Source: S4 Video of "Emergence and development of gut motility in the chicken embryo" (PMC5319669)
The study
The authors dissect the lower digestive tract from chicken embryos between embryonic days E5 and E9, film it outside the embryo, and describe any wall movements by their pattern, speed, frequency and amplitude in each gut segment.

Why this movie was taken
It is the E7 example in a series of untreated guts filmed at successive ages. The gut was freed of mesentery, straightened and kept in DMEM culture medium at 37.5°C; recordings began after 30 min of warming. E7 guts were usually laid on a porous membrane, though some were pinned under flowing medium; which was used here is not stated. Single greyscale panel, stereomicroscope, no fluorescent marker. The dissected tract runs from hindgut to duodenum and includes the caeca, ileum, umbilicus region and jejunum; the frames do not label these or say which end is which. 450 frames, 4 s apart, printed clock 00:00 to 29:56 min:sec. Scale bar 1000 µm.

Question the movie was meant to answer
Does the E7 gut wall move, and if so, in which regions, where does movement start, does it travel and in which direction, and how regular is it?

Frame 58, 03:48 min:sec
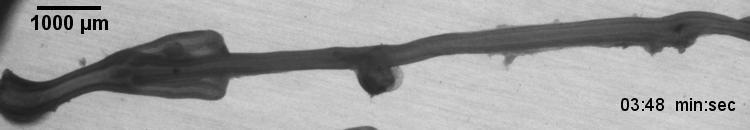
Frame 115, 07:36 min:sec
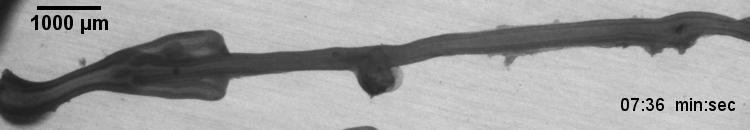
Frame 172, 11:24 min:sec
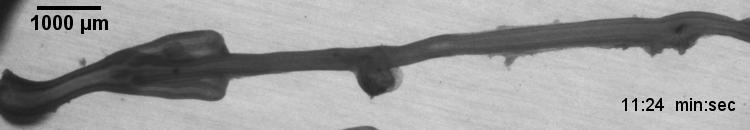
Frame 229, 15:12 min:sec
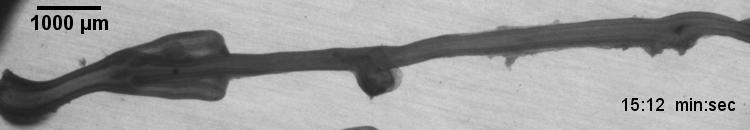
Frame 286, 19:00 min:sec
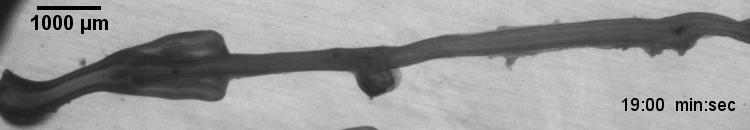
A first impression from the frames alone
Waves seem to pass the umbilicus in one direction only. The notes record about 20 ileal waves, all rostral, most of them crossing into the jejunum. No caudal jejunal ring is recorded entering the ileum, although jejunal rings are stronger and faster. All 16 collisions lie 0.75-1.9 mm rostral of the umbilicus. Timing alone could do this if an ileal wave always crosses first. Alternatively the boundary blocks caudal conduction. The slimmer ileum joining a wider jejunum should, on source-load grounds, favour conduction in the opposite direction, so one-way passage would be surprising. A third option is that the ileal waves said to fail near the umbilicus actually meet very weak caudal waves there.

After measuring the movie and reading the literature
One-way gut waves: timing fits, valve untested
In one 7-day chick gut, all 16 contractions that crossed the umbilicus ran headward and had already passed it before meeting a tailward wave, so the movie never tests whether tailward waves could cross; in another gut, at 8 days, one of seven waves appears to do so.

The first reader noticed that contractions seem to cross the umbilicus only from ileum to jejunum. In this one E7 gut the pattern is real. Kymographs of wall edge and brightness show a series of rostral waves in the ileum and no caudal one. About 20 waves are counted in mid-ileum and 16 just beyond the umbilicus. A search for caudal ileal waves found none, but a test with injected waves shows that weak ones would be missed.

This does not show that the umbilicus conducts one way. In 16 of 16 collisions the ileal wave had already left the umbilicus, and the meeting point lay 0.7-1.95 mm rostral of it. Colliding waves annihilate, as the authors state. Caudal conduction was therefore tested zero times. The test that would decide, silencing the ileal source or pacing each side in turn, cannot be run here, so timing is an inference from the order of events.

Other guts lean against a fixed valve, weakly. In S5 (E8) caudal waves run through the ileum next to the umbilicus early on, but may start there. In S7 (E8, calcium restored) one of seven waves can be followed from the jejunum past the stalk into the ileum; another is possible, one is out of order, and the averaged brightness lags do not confirm a direction. In Fig 6a (E7) one line seems to cross just after cobalt chloride. A coincident local start could imitate any of these. A block specific to E7 is not excluded.

The source paper already describes the main pattern, and Fig 2 plots this movie. Later work places wave origins often at the jejunum-ileum border and models such patterns with refractory, annihilating waves. What is left is a count of the order of events.

A side lead concerns ileal waves that fade before the umbilicus: 3 of 19. Conduction time lengthened before each: 72, 88, 104 s; 104, 120 s; 116, 132 s. This resembles a link that recovers slowly. But waves at equally short intervals also passed, recovery time does not separate the groups cleanly, conduction stayed slow after the failures stopped, and pairing was by hand. Fading beneath darker tissue is also possible. It is a lead from one gut, not a result.

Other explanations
1. A one-way block at the umbilicus at E7 (about 12%). For: 0 caudal crossings in S4, and clear crossing elsewhere is 1 of 7 waves in one E8 gut. Against: it was challenged 0 times in S4; 1 clear crossing in S7 and one apparent in Fig 6a; the failures seen are in the supposedly favoured direction. Not excluded at E7.

2. The 3 ileal failures are collisions with hidden weak caudal waves (about 10%, a separate question from 1). For: waves at 20-30% of rostral amplitude would be missed. Against: no caudal line seen; all three failures fall in the fast-rate period, with preceding intervals of 68-76 s.

3. Imaging artefact (under 2%). No repeated frames; edge and brightness signals agree.

4. The failures are detection loss, small waves fading under the darker umbilical tissue (about 30%). For: ileal waves are weak late in the movie; a weak peak at x=375, frame 225, may belong to one 'failed' wave. Against: no matching wave at x=405.

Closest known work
PMC5319669 (source, opened): nearest. It already reports rostral waves passing the umbilicus and annihilating nearby. Left over: the 16-of-16 ordering count, the S7 crossing, and the ileal failures.

PMC8874353 (Shikaya 2022, opened by keyword passages): E8-E12 midgut waves are mostly bidirectional, with origins frequently at the jejunum-ileum border. Differs in age; conduction across the border is not tested in the passages read.

PMC9465477 (Chevalier 2022 commentary, opened): annihilating waves with a 10-60 s refractory period reproduce E8-E14 patterns. It supplies the ingredients; it has no umbilical boundary or dropped waves.

PMC4740389 (not opened): weakly coupled pacemaker model; a lead only.

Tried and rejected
Caudal-wave search in the E7 ileum with injected controls: none found, but nearly blind at 20-30% of the rostral amplitude. E6 kymograph: contractions nearly synchronous, direction unresolved. E9 path round the bend: too distorted to follow single waves across. S5: caudal ileal waves could not be traced back to the jejunum; lags across x=440-400 were incoherent. S7 core-signal lags: incoherent, so the crossing rests on one wave's peak times and the edge picture. Automatic tracking broke at x=345 for several waves that visibly crossed, so failure counts were made by hand.

